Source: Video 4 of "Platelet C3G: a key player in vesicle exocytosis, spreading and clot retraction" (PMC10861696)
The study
The authors change the level of C3G, an activator of the small GTPase Rap1, in mouse platelets and in PC12 cells, a rat neuroendocrine line, and examine granule secretion, platelet spreading and clotting.

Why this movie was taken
It appears to belong to a set comparing granule release in PC12 clones. Cells carry neuropeptide Y fused to tdOrange (red), a cargo marker of dense-core granules. They are imaged by TIRF microscopy, which lights only a thin layer next to the coverslip, and stimulated with 56 mM KCl at 37 °C. The methods give one image about every 0.3 s for 30 s; whether every image is in this file is not stated. There is one panel, with no printed clock or scale bar. From file order the clone is probably the one overexpressing wild-type C3G, but this is unsure: it could be the GFP control, the hyperactive mutant C3G-Y554H or another clone of the set.

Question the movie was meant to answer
How does the granule marker signal near the cell surface behave over time around stimulation, in single granules and across the cell?

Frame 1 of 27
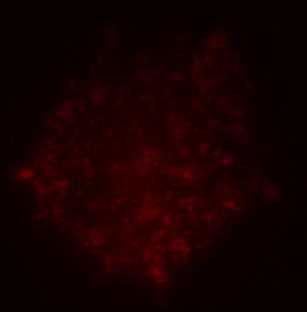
This PC12 cell stores peptide and catecholamine in dense-core granules, and NPY-tdOrange packed inside them reports those lying within roughly 100–200 nm of the adherent membrane. Granules bud from the Golgi, travel to the cortex, tether and dock, and are primed as SNARE proteins partly assemble. High potassium depolarises the membrane and opens voltage-gated calcium channels; calcium acting on synaptotagmin then drives fusion. A fusing granule should lose its marker, sometimes after a brief flash as its acidic lumen neutralises and cargo spreads, while newcomers can refill the cortex. C3G activates Rap1, which could alter granule supply, docking or fusion, so the movie probes how this pool behaves around the stimulus.

At present the cell holds a well-stocked cortical pool: dozens of discrete puncta, probably single granules or small groups, dot its footprint, with denser clusters toward parts of the margin and in a short protrusion at one edge. Softer, blurred patches along other edges probably mark granules deeper in the evanescent field, where the membrane sits farther from the glass. One still image cannot separate docked from passing granules, nor show whether potassium has already arrived, and the clone remains uncertain.

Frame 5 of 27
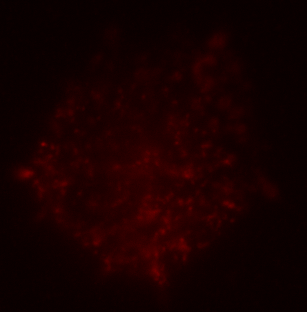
A granule at the cell margin, just above the short protrusion, arrives in the visible layer while most of its neighbours hold their places. Its NPY-tdOrange signal is barely detectable at first. It then appears as a separate punctum beside a dimmer granule, roughly doubles from frame 2 to frame 5 as it slides slightly outward, and becomes one of the sharpest spots in the footprint. The authors' arrow marks it partway through this rise.

Two processes could add to the rise: approach into stronger evanescent light, or a fusion pore neutralising the acidic lumen. In insulin-secreting cells neutralisation brightens NPY-td-mOrange2, probably the same label, only about 1.6-fold (PMC4474633). A gain from near nothing is larger than that, so approach probably dominates, with a narrow pore possible as a later contribution. Release itself is not yet shown; loss of the spot would be the test.

A second granule sharpens in the same way at the inner edge of a cluster in the lower half, from frame 2 on, and holds. No mass discharge is visible. The slight dimming is general, as bleaching would give.

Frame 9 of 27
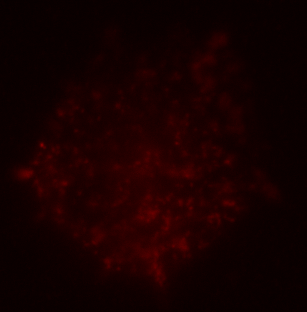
The granule at the margin keeps its peptide through this interval. Its NPY-tdOrange spot stays sharp and bright, shifting only slightly beside its dimmer neighbour, so the earlier rise has not ended in full release. That favours a granule that approached and is now tethered or docked, although a narrow pore retaining cargo is still possible.

The granule that had sharpened in the lower-half cluster does the opposite: it drifts a little toward the cell edge and dims progressively, losing about two fifths of its signal over four frames as it merges with the cluster. Such a slow slide out of view, with no flash or clear spreading cloud, fits retreat or movement among neighbours at least as well as slow release. A small group near the lower margin also fades. A small punctum emerges near the lower edge by the end, probably a newcomer entering the evanescent field, and near the margin opposite the protrusion an arc of granules fills in and closes into a ring-like cluster.

Most clusters persist, so there is still no synchronous discharge.

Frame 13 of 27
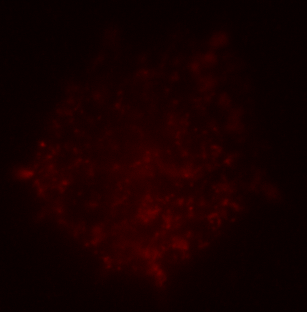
The cell continues to exchange individual granules at its cortex rather than emptying the pool. In the lower half, on the side opposite the protrusion, a granule present since the start stays in place and gains about 40% in NPY-tdOrange signal. If the evanescent field fades over about 160 nm, as in another PC12 study (PMC4661413), approaching by roughly 50 nm would be enough, so this looks like jitter of a tethered granule. The marked marginal granule still holds its peptide, which keeps tethering or docking the simplest reading.

Near the margin opposite the protrusion, an elongated cluster separates into distinct spots and a neighbouring arc breaks up while the ring-like group persists. One end of that arc first becomes a compact spot, then swells over two frames into a soft patch about half as wide again. This is the nearest thing yet to spreading cargo, but the patch stays rather than dispersing, so a granule backing out of focus or several granules overlapping are also possible.

Other granules leave the visible layer: a punctum farther up the margin from the marked one and one in the central upper footprint both fade without a flash or cloud, so retreat and slow release remain unresolved.

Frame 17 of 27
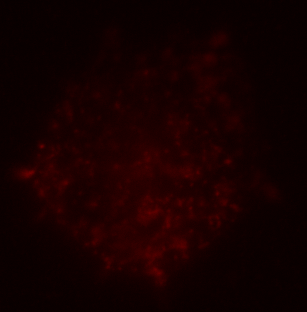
A second granule reaches the state the authors chose to mark. Near the margin opposite the protrusion, just above the ring-like group, a faint punctum of NPY-tdOrange sharpens out of diffuse signal and about doubles from frame 13 to frame 17. It is still there at the end, slightly shifted, with a fainter spot beside it. As with the first marked granule, a gain without a spreading cloud suggests arrival at the membrane, though this rise alone is modest enough that a narrow pore neutralising the lumen could supply much of it. Another punctum emerges beside a central cluster, probably also a newcomer.

The lower-half granule that had just brightened slips back, losing about a third of its signal, and stays sharp in the same place at close to its earlier level. A small gain and loss around a steady spot fits a docked granule shifting slightly in depth; it gives no sign of release.

The first marked granule keeps its peptide but is a little dimmer. Between it and the protrusion, signal now lines up in a thin row leading inward, perhaps granules along a cytoskeletal track. Most clusters persist, so the pool is still exchanging granules individually.

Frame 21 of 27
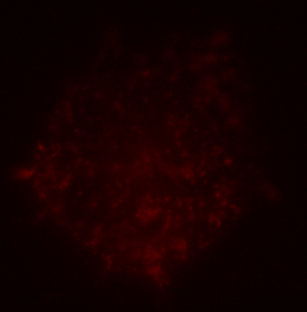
The cortex stays in the same regime: granules move, rearrange and fade individually, with no burst release. Near the margin opposite the protrusion, the ring-like group opens stepwise into a branched chain. Its NPY-tdOrange remains, so its granules have probably shifted relative to one another on the cortical actin mesh rather than emptied.

Just inward of that margin, one granule glides steadily toward the cell edge and away from a neighbour that stays put. Its consistent direction suggests transport along a cytoskeletal track more than random jostling, although tethered diffusion is possible over so short a path.

The first marked granule retains peptide, as does the second, which makes prompt full fusion unlikely for either. By contrast, a punctum on the flank above the first fades into diffuse signal, and a group at the lower margin loses sharpness. Without a flash or spreading cloud, retreat or slow release could explain either loss, and bleaching may contribute.

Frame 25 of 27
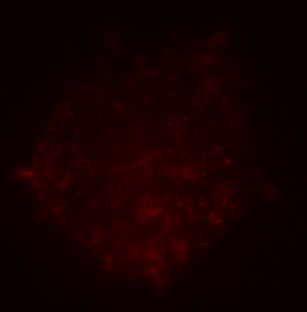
The second marked granule gives the most release-like change so far. It stays sharp into frame 22, then in a single frame loses nearly half its peak NPY-tdOrange signal and is replaced by a soft patch about half as wide again. Signal just outside the old spot rises at the same moment, while the total over spot and surroundings barely falls at first. Spreading of cargo through a widening pore would do this; in insulin-secreting cells, restricted pores can hold peptide for seconds before a rapid loss (PMC6557626). Yet the patch lingers to the end of the interval, whereas freely diffusing peptide should vanish, so a granule tilting back into a deeper cluster or breaking into several is also possible.

The first marked granule behaves differently. It fades steadily, to about half by the end, without widening or lighting its surroundings, while the protrusion beside it stays bright. Bleaching alone is too slow for this; retreat from the membrane is probably the simplest reading, with slow release possible.

Exchange continues elsewhere. The branched chain draws back into a compact cluster without emptying, and in the upper footprint one elongated spot becomes two. Along the lower margin, one small group sharpens while the larger one farther along dims.

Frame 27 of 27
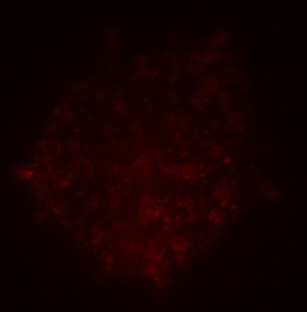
The cell ends the movie still holding a full cortical stock of granules, with small exchanges and no late burst. The first marked granule now all but disappears from its site, ending its slow fade without a cloud, and a faint new punctum appears just inward of it. A newcomer may be taking a neighbouring place, or the same granule may have moved.

In the central cluster of the lower half, NPY-tdOrange concentrates at one side and sharpens into a short oblique streak, while the rest of the group softens. One granule has probably moved closer to the membrane or lined up with a neighbour; a pore neutralising its lumen is possible, but no cloud of peptide spreads. Near the protrusion, the thin row of signal running inward breaks up, perhaps as granules shift out of line, and a few small puncta in the lower half weaken.

Across the movie, granules arrive, linger, rearrange and leave one at a time. The sudden blurring of the second marked granule is the best candidate for exocytosis; most other losses fit retreat or movement as well. Without a visible stimulus time or a control clone, none can be assigned to potassium or C3G.

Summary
Dense-core granules carry peptide to the cell cortex, tether, dock and are primed; in other work on these cells, depolarisation admits calcium, which triggers SNARE-driven fusion. Times are frame numbers, because the movie has no clock and the interval per frame is unconfirmed.

At frame 1 this PC12 cell holds about 130 detectable NPY-tdOrange puncta at its adherent membrane. Between frames 1 and 5 a granule above the short protrusion appears and brightens strongly; it holds for many frames, fades gradually from about frame 22 and is nearly gone at frame 27. A granule in a lower-half cluster sharpens at frames 2–4 and is lost by frame 10. From frame 13 a second marked granule sharpens near the opposite margin, holds to frame 22, then blurs abruptly into a wider, dimmer patch at frame 23. Nearby, an arc closes into a ring by frame 9, opens into a chain by frame 21 and compacts by frame 25 without losing signal. Cell-wide signal falls smoothly by about a fifth, similarly in upper and lower regions, yet the number of puncta does not fall. Only about half of the frame 1 sites still carry a punctum at frame 27, so the pool turns over locally without mass discharge.

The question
The movie answers this partly. Single granules appear, linger for different periods and leave at different moments. The cell-wide decline is smooth and even, so bleaching probably explains most of it, though retreat and release may contribute. Most single losses show no flash or cloud. The exception is the second marked granule (frames 22–23), whose sharp spot drops as its surroundings gain signal: suggestive of cargo spreading, but not proof, because the patch lingers. In another PC12 study, 56 mM potassium mainly released granules already at the membrane, with a time constant near 20 s (PMC4661413), so scattered single events would be expected over a short recording. Behaviour before and after stimulation cannot be compared, because potassium arrival is not marked. With one cell of uncertain clone and no identified control, the movie cannot show an effect of C3G.

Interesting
First, the two marked granules end differently: the first fades over several frames at constant width, while the second blurs within one. The first may have withdrawn and the second opened a pore. The difference is fairly certain, the cause a guess. Another Rap1 activator, Epac2, restricts fusion pores in insulin-secreting cells (PMC6557626), so pore behaviour is worth testing for C3G. Faster TIRF with this label and a pH-insensitive NPY tag on the same granules would separate pore opening from movement.

Second, the ring-like group becomes a chain and then a compact cluster while retaining signal (frames 9–27). Cortical actin may hold or reposition these granules; one large deforming compartment is also possible. The shape change is fairly certain, its cause a guess. Actin co-imaging, latrunculin and super-resolution would test it.

Third, the short protrusion stays bright throughout while a granule beside it comes and goes. It may be a storage site with few releases, or granules may be replaced there unseen. Persistence is clear, its meaning uncertain. Photobleaching recovery and local calcium imaging would help.

